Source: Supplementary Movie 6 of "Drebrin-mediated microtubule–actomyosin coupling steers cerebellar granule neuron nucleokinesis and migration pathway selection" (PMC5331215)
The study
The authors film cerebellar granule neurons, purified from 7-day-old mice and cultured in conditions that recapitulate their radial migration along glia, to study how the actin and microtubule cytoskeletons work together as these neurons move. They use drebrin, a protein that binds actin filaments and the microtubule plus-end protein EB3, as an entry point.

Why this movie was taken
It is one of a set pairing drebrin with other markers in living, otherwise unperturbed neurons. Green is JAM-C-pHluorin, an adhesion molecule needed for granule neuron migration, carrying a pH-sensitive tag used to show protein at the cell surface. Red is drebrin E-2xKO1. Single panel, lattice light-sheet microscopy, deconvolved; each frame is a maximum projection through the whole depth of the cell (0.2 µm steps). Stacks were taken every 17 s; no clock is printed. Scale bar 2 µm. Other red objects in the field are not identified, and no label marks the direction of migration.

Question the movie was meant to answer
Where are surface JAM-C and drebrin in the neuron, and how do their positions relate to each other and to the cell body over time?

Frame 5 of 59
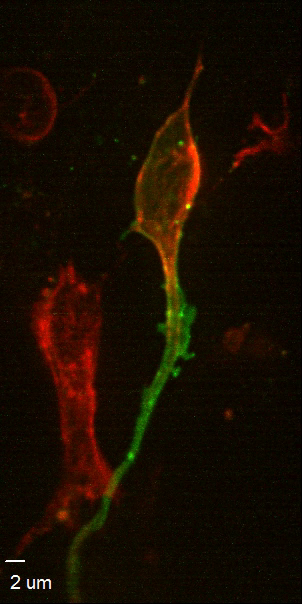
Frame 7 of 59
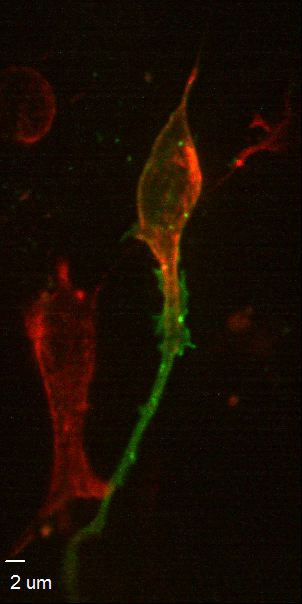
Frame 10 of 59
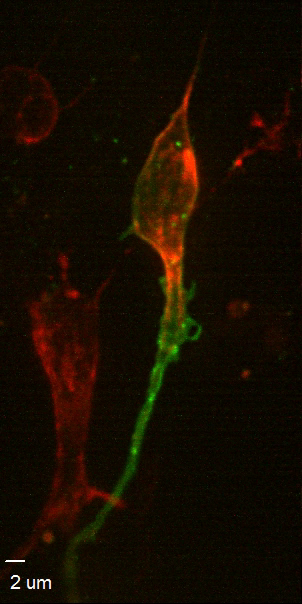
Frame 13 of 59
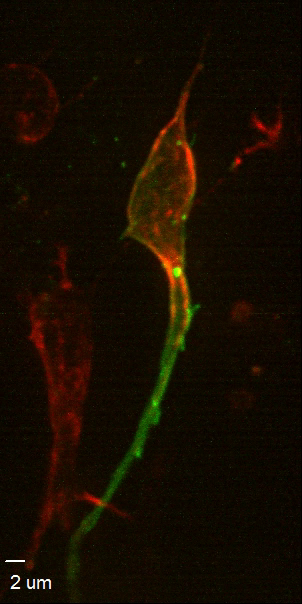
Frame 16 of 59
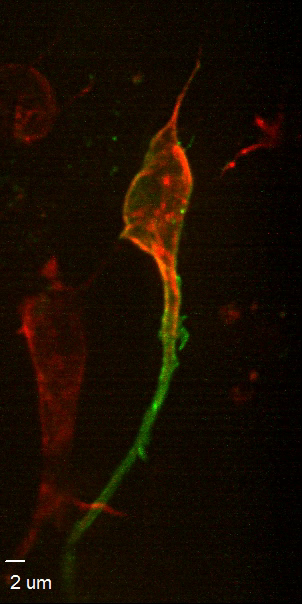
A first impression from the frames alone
Protrusions collapse where drebrin extends along the shaft and reopen beyond its limit. Seen: veils flank the proximal shaft in frames 5-10. Drebrin brightens in the neck by frames 9-10, and its strands run farther down the shaft through frames 12-20 while the veils collapse to a nearly smooth shaft with a few spikes. Drebrin then retreats to the funnel by about frame 28, and veils and a long spike restart just outside it (frames 29-45). At frames 54-59 faint drebrin again fills a smooth stretch of shaft, and the JAM-C lobes open only beyond it. Inference: the drebrin domain may stabilise bundled actin and suppress branched-actin protrusion, so its edge sets where the neuron explores. The reverse order, in which collapse lets drebrin enter, is also possible. The relation is imperfect, since strands run beside veils in frames 7-10 and some spikes remain at frame 16.

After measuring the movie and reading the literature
Membrane veils and drebrin: no consistent opposition
In one filmed migrating neuron, membrane veils on the base of the leading process vanish and reopen while the actin-binding protein drebrin moves out and back, but veils lie beyond the drebrin limit in only about half the frames and not in three other filmed neurons, so no rule is shown.

The proposed rule, that protrusions stop where drebrin extends and reopen beyond it, holds in 30 of 59 frames and 2 of 5 epochs of this movie and in 0 of 3 other movies measured. Its cause cannot be tested here, because no movie moves or removes drebrin while watching veils.

What is seen in this one neuron is real. JAM-C-positive veils flank the proximal shaft in frames 1-12, are nearly gone by frames 20-25, and return later with a long spike and lobes. Drebrin strands reach farthest in frames 16-21, shorten by about 5 µm, and extend again. In frames 25-39 protrusion lies mainly just beyond the drebrin limit (12 of 15 frames). In frames 53-59 it does so at the 30% cut (6 of 7), but not at 40 or 50%.

Elsewhere it fails. In frames 1-12 and 40-52 the two overlap. The long spike starts outside the drebrin domain, is overtaken by it and survives. Movie 7's distal veil is full of drebrin, and width and drebrin correlate positively in Movies 3, 4 and 7, with imperfect masks.

Some measurements go against this sceptical reading. At two of four cut-offs the real front fits the veils better than time-shifted fronts. In the band swept by the front, drebrin is higher when the shaft is narrower, and 8 of 10 lagged tests there say high drebrin precedes narrowing. The band was chosen afterwards and the most conservative red measure gives p=0.12-0.31, but a local link in this cell is not excluded. Which comes first is also open: veils lead drebrin by about ten frames in 3 of 5 front measures and not clearly in the other 2.

The likeliest account is two loosely coupled cycles. The drebrin advance and contraction is already plotted in the paper (Fig. 1h-j). The late ruffling bout drifts outward at roughly 1.3 µm/min, somewhat like neurite actin waves (PMC4805541), but the first bout drifts inward and no F-actin was imaged.

Fig. 2d is this movie; the paper discusses only JAM-C puncta. Published drebrin manipulations point both ways. What remains new is an n=1 description. A decisive test would follow membrane, F-actin and drebrin at fixed exposure through many cycles, then displace drebrin locally.

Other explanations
A. Drebrin suppresses protrusion, about 12%. For: frames 25-39; local negative band and lagged tests above; shifted-front test at two of four cuts. Against: 3 of 5 epochs; the spike persists; Movie 7's distal veil is full of drebrin; 0 of 3 movies repeat; in Supplementary Fig. 4 the drebrin-labelled process carries spikes after blebbistatin (one cell, by eye). No perturbation available.
B. Veils come first, drebrin enters as that stretch narrows, about 18%. For: veil area leads front advance by 10-11 frames (rho about +0.8) in 3 of 5 front measures (p=0.013, 0.027, 0.053). Against: the other 2 of 5 give a 3-frame lead with p=0.56-0.62; a raw-threshold front jumps at frames 10-11 together with the collapse; only two cycles. Width predicting later red: Movies 3 and 4 p=0.07-0.5; Movie 7 p=0.00-0.11 but mask and signal are one channel. In the main movie it gives p=0.00-0.08 over the full range, but not in the second half for most normalisations.
C. Geometry or display, about 15%: narrowing concentrates projected red, the funnel moves down the shaft in bout 2, brightness is uncalibrated. For: results change with normalisation and cut-off. Against: strands visibly extend and shorten.

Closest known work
Nearest: PMC5331215 (source, opened): same movie, drebrin advance and contraction; nothing on veils. What is left as new is only the n=1 description of veils disappearing and reopening relative to the drebrin limit.
PMC4805541 (passages opened): actin waves travel from soma to neurite tip and transiently widen the shaft. Same: moving shaft widening. Differs: hippocampal neurons, no drebrin in the passages returned, and only 1 of 2 bouts here moves outward.
PMC4289176 (passages opened): JAM-C-pHluorin and F-actin in migrating granule neurons; follows adhesions, not veils or drebrin.
PMC4422745 (passages opened): drebrin knockdown increases branched neuroblasts; no live local measure.
PMC3356577 (passages opened): drebrin overexpression induces spikes and filopodia, opposite to suppression.
PMC5575062, PMC5741660: search openings only.

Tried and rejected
Inside/beyond-front test at four cut-offs with time-shifted fronts, in the main movie and Movies 3, 4 and 7; front-veil lags with phase-randomised controls; lagged regression with circular shifts, five red normalisations, both halves and one band, also in Movies 3, 4, 7. Suppression was not accepted: positive results depend on cut-off, normalisation or a band chosen afterwards, and no other movie repeats them. An absolute red threshold was set aside as uncalibrated. The outward-wave reading was narrowed because bout 1 moves inward.

